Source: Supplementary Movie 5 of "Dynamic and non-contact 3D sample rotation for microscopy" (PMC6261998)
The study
The authors place magnetic material in or next to a specimen, apply an external magnetic field, and test whether this can control how the specimen is positioned in the microscope. They use fixed mouse embryos and Artemia, and live zebrafish embryos and larvae.

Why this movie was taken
It tests an arrangement of four electromagnets in tetrahedral geometry around the sample tube of a light-sheet (SPIM) setup. A live zebrafish embryo, 5 h post fertilisation, had superparamagnetic beads (2.8 µm) injected into its yolk. It is inside its chorion, in a transparent FEP tube; the paper gives an inner diameter of 1.0 mm and a chorion of about 1.2 mm. The electromagnets have tapered tips and can be switched separately. Single bright-field view, no fluorescent marker. The printed clock runs from 0.0 to 51.0 s over 365 frames (about 0.14 s apart). There is no scale bar, and the first and last frames carry no label saying which magnet is on.

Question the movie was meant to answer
What, if anything, happens to the position and orientation of the embryo while the electromagnets are operated, and how quickly?

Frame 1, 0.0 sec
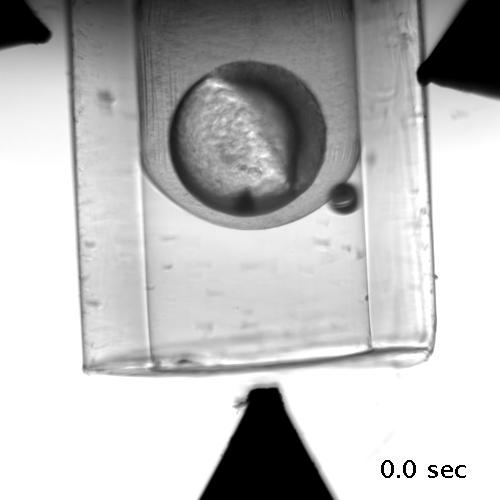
A zebrafish embryo at 5 h is normally a blastoderm cap of cells on one large, yolk-filled cell, with a yolk syncytial layer between them, about to enter gastrulation. Perivitelline fluid separates it from the chorion, so it can turn freely inside. It has no muscle yet, and in other work epiboly advances only micrometres per minute, so any fast turning over these 51 s should be passive. Beads collected at one place in the yolk should act as an off-centre handle: a field gradient pulls them toward the active tip, and the embryo rotates or shifts until viscous drag and contact stop it.

Here the embryo is intact and rounded, roughly 0.7 mm across judged against the 1.0 mm bore, so the disc is the embryo itself. The rounded boundary around it, spanning the bore, is probably the compressed chorion, though a fluid meniscus is possible. A coarse, bright region meets a smoother, darker one along an oblique border; which is blastoderm is unclear, because yolk refracts strongly. A dark wedge at the margin nearest the lower magnet is probably the bead mass, although a refracted image of a tip could look similar. One frame cannot show whether it is being pulled there or resting.

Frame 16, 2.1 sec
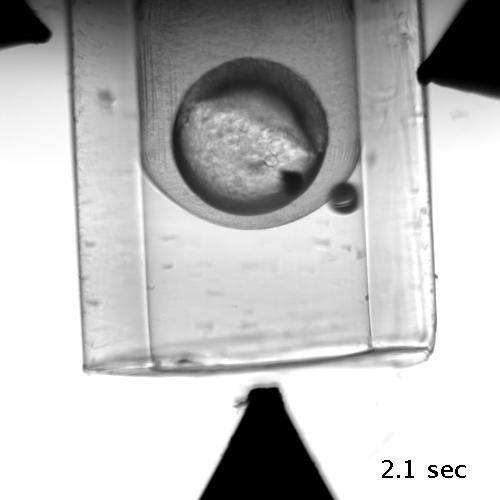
The embryo is being turned as a whole from the very first frame: within about 2 s it rotates roughly 40° inside a stationary surround, at about 15–20°/s to begin with and rising to about 23°/s. The dark wedge swings from the margin facing the lower magnet toward the side of the right-hand magnet. The coarse/smooth border and a small round inclusion turn the same way, so the yolk carries the beads with little visible slippage. The embryo's centre shifts only about 15 µm, so torque on an off-centre load dominates over net pulling.

The wedge moving with the tissue weakens the refracted-tip alternative and supports a bead mass. With no resting phase recorded, the drive was probably already on at 0.0 s. This speed rules out epiboly, and the direction suggests a pull toward the right-hand tip, though no label confirms which magnet is on. The surrounding boundary stays fixed, so low-friction turning in perivitelline fluid is likely. The beads lie against the coarse region, making it probably yolk, but projection leaves that uncertain.

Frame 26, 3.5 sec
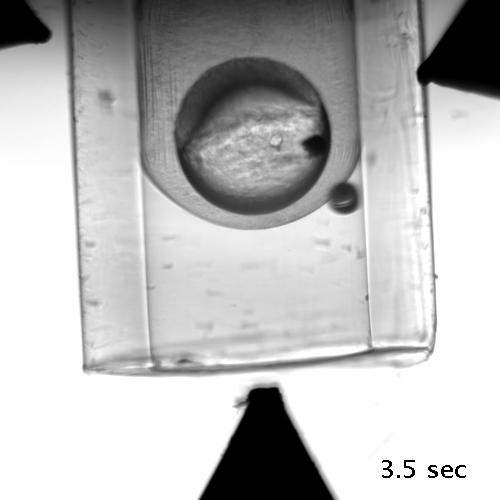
The embryo keeps turning as one rigid body and speeds up, from about 23°/s to about 27°/s, until at 3.2–3.3 s its motion changes abruptly. The turn then jumps to about 35°/s, and the centre, which had crept at about 6 µm/s, starts toward the right-hand tip at over 20 µm/s. Over the whole interval the bead mass sweeps about 40° around the margin and the coarse/smooth border tilts by the same angle, so the load is not dragging through the yolk.

At this size and speed viscous drag should far outweigh inertia, so a step in speed implies a step in force. The current may have risen, a competing magnet may have been switched off, or a contact with the chorion may have slipped. The beads still lie some 25–30° short of facing the right-hand tip, so a lever arm remains.

Near-profile anatomy is now clearer: a darker cap of fairly even thickness arches over a smooth dome and ends in two notches near the equator. This is probably blastoderm over domed yolk, with its margin near 40–50% epiboly; the coarse region would then be uncovered yolk holding the beads. The inclusion sits slightly closer to the centre, hinting at some out-of-plane tilt.

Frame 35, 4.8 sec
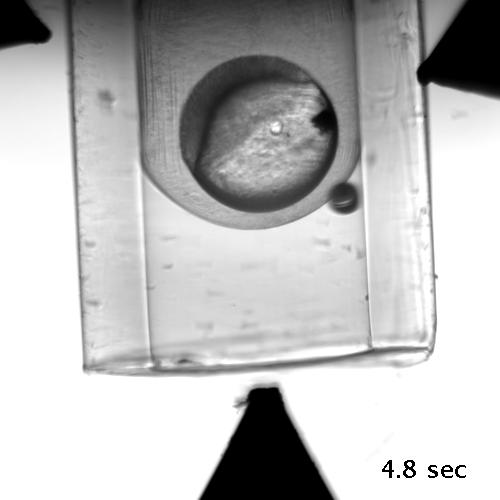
The embryo's turn is now slowing as the beads come nearly into line with the right-hand tip. The bead mass and both notches of the presumed blastoderm margin move together through only about 20° in 1.3 s, with the pace falling from about 30°/s to 7–8°/s by the end. The beads now face the tip to within 5–10°. This fits a pull whose lever arm shrinks as the load approaches the line from embryo centre to tip.

The whole embryo meanwhile drifts about 30 µm toward that tip at a nearly constant 22–23 µm/s, the pace it took up in the step at 3.2–3.3 s. The drift therefore does not grow as alignment improves; the net pull stays about the same while its turning effect fades. That argues against a weakening current as the cause of the slower turn, although wall friction could still contribute. The surrounding boundary stays fixed.

The presumed animal pole now points away from the tip and upward along the tube. The inclusion again moves closer to the projected centre, supporting a modest out-of-plane tilt. The margin's outline is retained, so the tissue appears carried around without visible distortion.

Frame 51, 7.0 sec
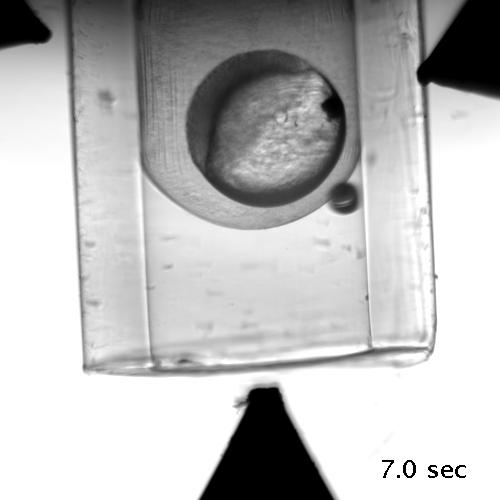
The embryo has almost finished turning and is now mainly being pulled bodily toward the right-hand tip. The bead mass and blastoderm margin advance only about 6° in 2.2 s, bringing the beads into line with the tip to within a few degrees, while the embryo's centre drifts about 40 µm, slowing from about 23 to 13 µm/s. The turn had nearly ended by about 5.5 s, while the drift was still about 20 µm/s. This order fits beads that lose their lever arm while the pull persists; the later loss of drift is probably resistance from the narrowing fluid gap or the chorion. The path runs somewhat more upward along the tube than the direct line to the tip, perhaps because the curved envelope or fluid flow guides the embryo.

The beads also lie slightly nearer the projected margin, and the inclusion fades and shifts off its earlier position. This suggests a small residual tilt that carries the load toward the image plane. The embryo still has a narrow gap from the bore wall, and its rounded outline shows no obvious bulge at the beads, so the yolk appears to bear the load.

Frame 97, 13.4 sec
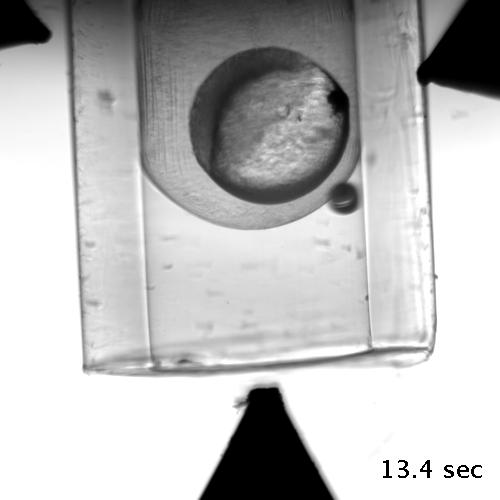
The embryo is settling into a new resting pose, with its bead load held on the side nearest the right-hand tip. Its centre moves only about 20 µm in 6.4 s, mostly in the first 3 s, and then almost stops at about 1 µm/s, against 13 µm/s at the start. The beads and blastoderm margin turn only about 2° further together, leaving the load within a few degrees of the tip line.

The pose persists without drifting back, as expected if a maintained pull holds it, although at this scale an unpulled embryo might also simply stay put. A gap of roughly 40 µm to the bore wall remains in projection, so the embryo has probably stopped against the chorion outside the focal plane, or been slowed by fluid squeezed from the narrowing space.

The outline is now slightly angular at the beads. They may be pressing on the yolk surface, or a small tilt may have brought them into profile; nothing suggests they break through.

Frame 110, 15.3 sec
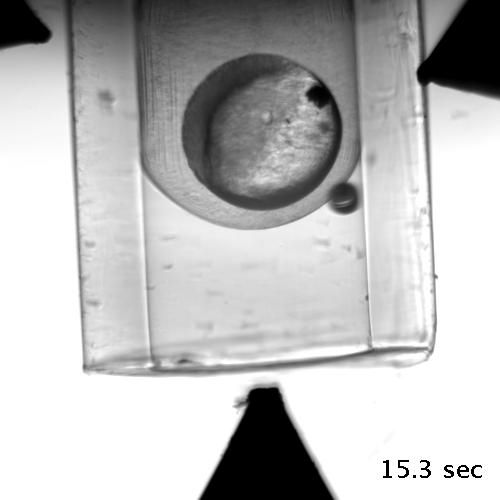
The embryo is leaving the pose it held. It starts to move abruptly at 13.6–13.7 s, so the pull toward the right-hand tip has probably dropped or been replaced by another. Its centre backs off roughly 45 µm, away from that tip and down the tube, at over 40 µm/s in the first 0.3 s and slowing to under 20 µm/s. This nearly retraces its earlier approach, as expected if a pressed chorion recoils or the embryo settles back, though a new magnet could also draw it. The quick departure supports the idea that the earlier pose was held by force.

Release alone does not easily explain the turn that accompanies this. The beads swing about 12° upward around the embryo and leave the projected margin, and the inclusion shifts across the yolk, while the blastoderm cap turns little in the plane. The embryo is therefore probably rolling partly out of plane, perhaps toward the fourth, unseen magnet. The angular corner at the beads smooths out, consistent with relieved pressure or with the tilt.

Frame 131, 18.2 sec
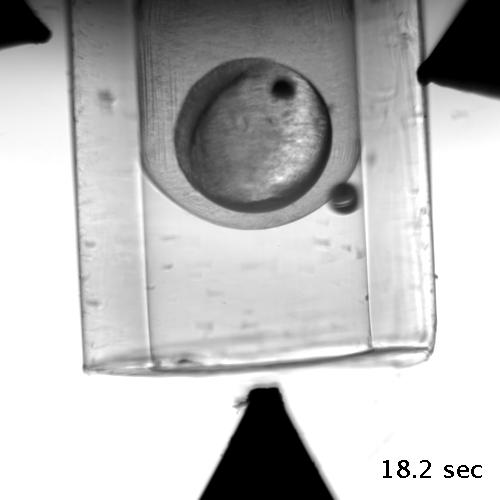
The embryo is now being actively turned and drawn away from the right-hand magnet. Its centre moves about 40 µm toward the left side of the tube at about 14 µm/s, with only a slight slowing. A relaxing chorion would give a clearly decaying motion, so this weakens the recoil explanation in my last note.

The turn comes in two stages. The bead load first moves around the embryo at a steady 5–6°/s in projection; then, at about 17.1–17.2 s, it abruptly accelerates, passing 20°/s by 18.2 s and gaining roughly 25–27° in all toward the upper left. So sharp a kink suggests a new drive, with the left-hand magnet the good candidate: the beads are then some 110° from that tip, where their lever arm is near its greatest. The leftward drift was already under way and does not step up, so the earlier stage needs another cause, perhaps the fourth magnet or an incomplete release.

The beads also move inward and blur, the pale inclusion slides the same way, and the dark spot near the right margin shifts outward. Together with the thinning profile of the presumed blastoderm cap, this indicates whole-embryo roll out of plane, probably with the spot on the opposite face.

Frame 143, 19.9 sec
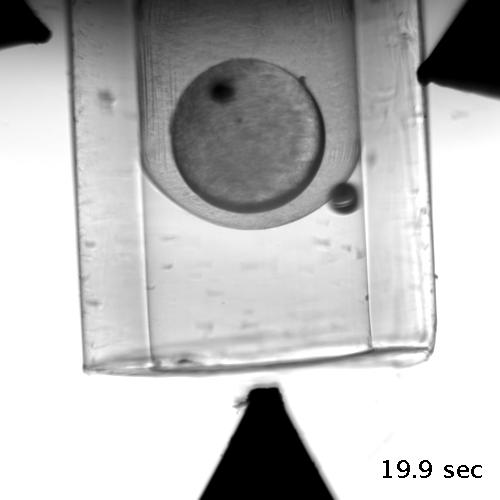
The embryo is now turning at its fastest toward the left-hand magnet. The bead load crosses the upper half of the yolk, speeding up from about 23°/s to just over 40°/s in projection near 19.5 s and easing to about 35°/s, and covers about 60° in 1.7 s. Part of the peak is projection, because the beads pass well inside the outline; if they lie near the yolk surface, the true peak is about 30°/s. They are still roughly 30–35° short of the left tip's direction in projection, so much of the lever arm remains. The embryo meanwhile drifts about 25 µm leftward, again near 15 µm/s, strengthening the case for that magnet.

The rotation mixes in-plane turning with roll. The dark surface spot advances only about 25° along the outline, while the beads sweep much farther inside it and a small yolk speck moves with them. The spot's path in profile weakens my suggestion that it lay on the opposite face. The blastoderm's crescent fades into a uniform disc, so the cap has probably turned toward or away from the viewer; its cells need not have moved.

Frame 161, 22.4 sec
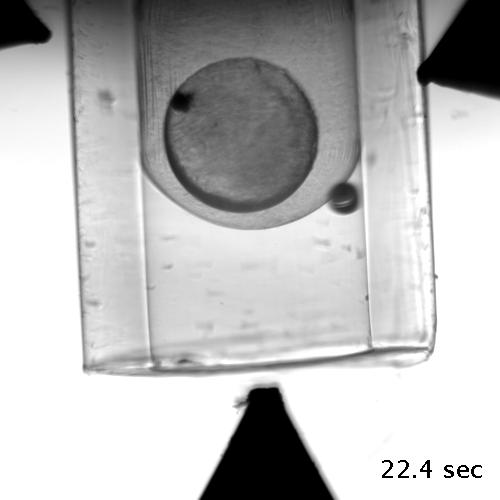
The embryo is finishing its turn with the bead load lined up on the left-hand tip, mirroring its earlier alignment on the right-hand one. The beads turn about 30° around the embryo, slowing from roughly 30°/s to almost nothing by 22 s, and end within a few degrees of the tip's direction. The embryo still drifts about 30 µm leftward, slowing only from about 17 to 8 µm/s, and its edge remains about 100 µm from the bore wall. The turn dies away much more completely than the drift, which favours loss of lever arm over wall contact or a failing current, and makes the left-hand magnet the likely source.

The dark surface spot turns by a similar angle, again as expected of a rigid body, but slips slightly inside the outline. The beads move outward and sharpen near the margin, so some roll accompanies the turn and brings them toward the focal plane. A textured rim emerges on the side away from the beads, probably blastoderm returning to oblique profile, with the spot possibly one of its margin notches.

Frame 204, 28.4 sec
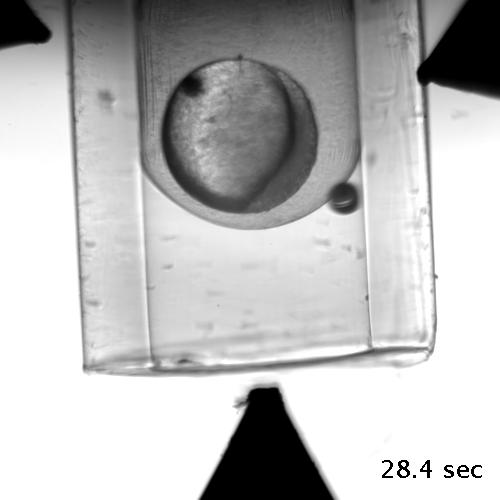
The embryo holds its left-facing pose for nearly 3 s, is then released, and rolls out of plane. Its leftward drift fades after roughly 14 µm. At about 25.1 s its centre abruptly springs back some 4–5 µm from the left-hand tip without turning, so that pull has probably been cut. About 0.3 s later the bead load starts to move: it reaches the projected margin, then passes back inside it, higher up and blurred, some 15–20° off the left tip's line. The delayed start suggests a second drive, possibly the fourth magnet, though an unbalanced embryo settling once freed is also possible. The centre then stays nearly still in projection, although motion in depth would be hidden.

The roll brings the blastoderm back into profile as a crescent roughly opposite the beads, while the yolk brightens and regains its coarse texture. This supports the cap having lain across the light path, and the coarse region being uncovered yolk. It is turning, not epiboly.

The dark spot moves the opposite way in projection, as expected of roll, and now projects from the yolk surface away from the blastoderm edge. My margin-notch suggestion therefore looks wrong; it may be an injection scar or debris.

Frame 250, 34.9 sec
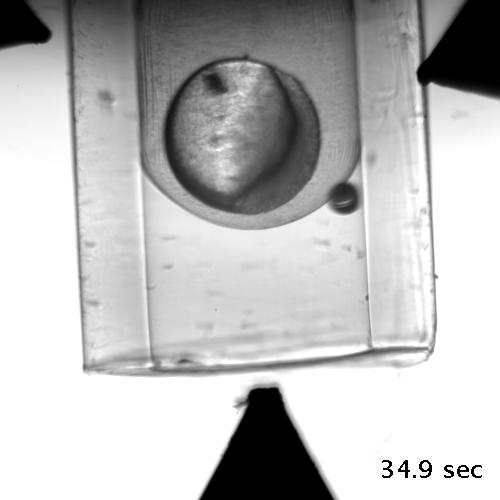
The embryo continues the roll seen earlier but ever more slowly, as if approaching a new equilibrium. Its bead load slides inward from the left-hand margin across the upper yolk, mostly before about 33 s, and has almost stopped by 34.9 s. If the beads stay at a fixed depth near the yolk surface, this amounts to roughly 25° of turning in 6.5 s, about 4°/s on average and far slower than the swing toward the left-hand tip.

The beads hardly change height, and the dark surface spot near the top barely moves, so the embryo is probably turning about an axis close to the tube's length. This fits a pull along the viewing direction, such as from the fourth magnet, weakening as the lever arm shrinks; slow passive settling without current is also possible. The centre backs off only about 10–15 µm from the left-hand magnet, further evidence that its pull has ended.

The bead mass now looks elongated, probably because it is seen more face-on. The blastoderm crescent keeps its thickness, with no visible epiboly.

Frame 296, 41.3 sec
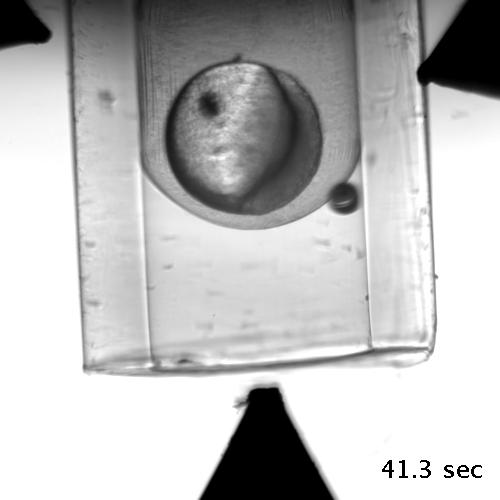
The embryo all but rests for about 4 s and then starts a new turn, probably because a different magnet has switched on. The bead load creeps only about 25 µm further inward, ever more slowly, until about 39.3 s. It then reverses its sense around the embryo and moves roughly 105 µm down the tube across the yolk, at up to 80 µm/s at first and about 50 µm/s after. If it stays near the yolk surface, that is about 20° in 2 s. An abrupt start from near rest points to fresh torque rather than continued settling, and the direction favours the lower magnet, although the slight leftward component does not point straight at its tip.

Yolk texture shifts down too, while the blastoderm crescent barely changes, so the embryo is probably rolling about an axis near its animal–vegetal axis. The bead mass looks rounder, consistent with a changed viewing angle. The centre moves only about 10 µm, so turning dominates.

The beads had paused well off the viewing direction, which weakens my suggestion that they were nearing alignment with a fourth magnet on that axis; passive settling or friction now seems at least as likely.

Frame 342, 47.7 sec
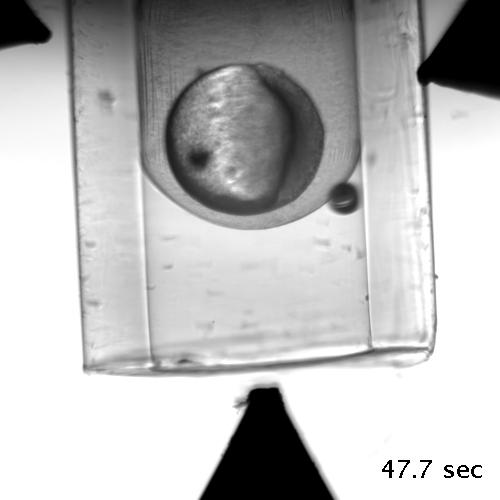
The embryo keeps turning under what looks like a sustained but weak torque, most likely the lower magnet pulling its beads. The bead load travels about 250 µm down the tube at a nearly constant 40 µm/s, or roughly 42° if it lies near the yolk surface. That is only 6–7°/s, well below the roughly 30°/s reached toward the left-hand magnet, and the centre barely shifts. The lower tip is farthest from the embryo, so a weaker field gradient would fit both. Gravity on dense beads could also turn it, but the abrupt start from near rest argues against that.

The blastoderm margin swings about 20–25° and the dark surface spot slides along the outline in the same sense, so an in-plane turn now accompanies the roll; rotation about the animal–vegetal axis alone no longer suffices. The beads are still well short of the lower tip's direction, so a remaining lever arm would explain why the turn has hardly slowed. The cap keeps its shape, carried passively.

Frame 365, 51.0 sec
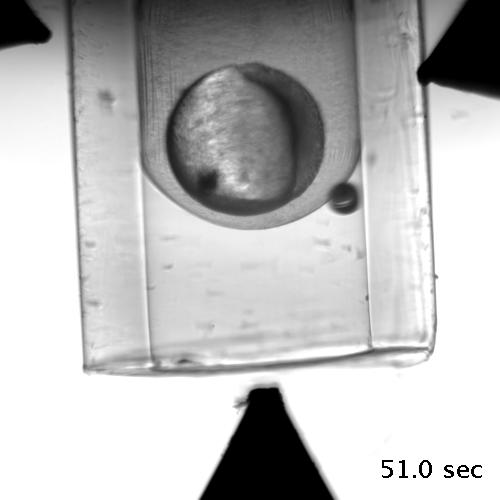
The embryo is still turning toward the lower magnet when the recording ends, so it has not reached alignment. Its bead load moves about 120 µm further around the uncovered yolk, down the tube and slightly inward from the left side, at a steady 35–40 µm/s. If it lies near the yolk surface, that is roughly 20–21° in 3.2 s, or 6–7°/s, no slower than in the previous interval. The beads probably remain some 55–60° from the tip's direction in three dimensions, so most of their lever arm is intact, which would explain why the turn has not begun to slow as it did near the other two tips.

The blastoderm margin rotates about 10–15° in the same sense, and the fading dark surface spot slides along the outline with it, which again indicates whole-embryo turning mixed with roll. The centre hardly moves, so weak torque still dominates over pulling. The bead mass stays compact and the yolk outline round, with no visible tearing or epiboly, although longer-term viability cannot be judged here.

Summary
At 5 h the embryo is a blastoderm cap on a large yolk cell, able to turn inside its chorion. The dark inclusion, almost certainly the injected beads, acts as an off-centre handle, so a magnetic pull turns the whole embryo against viscous drag.

The embryo was already turning in the first frame, at 15–20°/s, rising to about 27°/s. At 3.2–3.3 s the turn stepped up to about 35°/s and a drift of over 20 µm/s toward the right-hand tip began. The beads faced that tip by 5–7 s, and the embryo nearly stopped by about 10 s. It left this pose abruptly at 13.6–13.7 s, turned slowly, and from about 17.1 s swung toward the left-hand tip, peaking just over 40°/s in projection (probably about 30°/s in three dimensions) and aligning by 22 s. At 25.1 s it sprang back slightly, then rolled out of plane ever more slowly until 39.3 s. A slower turn, mostly 6–7°/s, then carried the beads toward the lower tip and was unfinished, without slowing, at 51 s. Slowing near alignment fits a shrinking lever arm. The cap and yolk were carried as one body, with no visible epiboly.

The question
The movie answers this partly. Clearly, the embryo turns through large angles within seconds and shifts by tens of micrometres, too fast for epiboly and many hours before the first motor behaviour at about 18 h [PMC3917250]. The bead load faces the lower side at 0.0 s, the right-hand tip at 7.0 s and the left-hand tip at 22.4 s, so orientation followed two tips in about 5 s each. The 41.3 s and 51.0 s frames show a slower, incomplete turn, probably toward the lower magnet. Abrupt changes at 3.2–3.3, 13.6, 17.1, 25.1 and 39.3 s look like switching, but this was inferred from motion: no label or bead-free control confirms which magnet acted, and the fourth magnet's role, passive settling between pulls and movement in depth remain uncertain. In the paper's permanent-magnet movie, bead-carrying 4 h embryos lay still until the magnet approached and then turned, which supports a magnetic cause.

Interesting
First, the beads stayed compact and turned with the yolk. The yolk or its cortex may resist nanonewton-scale loads like a soft solid. I am fairly sure of the lack of large slippage, but not of the cause. Tracking beads against labelled yolk granules under stepped force, with and without actin disruption, would test this.

Second, the bead-bearing side moved at about 200 µm/s in fast turns, but the embryo's centre at only about 5–25 µm/s. A single off-centre pull on a free sphere should give comparable speeds. The chorion may hinder translation, or field alignment of the bead mass may add pure torque; I am moderately confident of the mismatch. Comparing dechorionated embryos, and uniform with gradient fields, would separate these.

Third, the cap kept its shape throughout. These 51 s are too short to test tolerance, but the paper's long-term movie follows one injected, repeatedly rotated embryo through epiboly to head and tail formation, so gastrulation can proceed after such handling. It shows no uninjected sibling. Timing of epiboly and survival to larval stages, against bead-injected embryos without a field, would test for subtler harm.

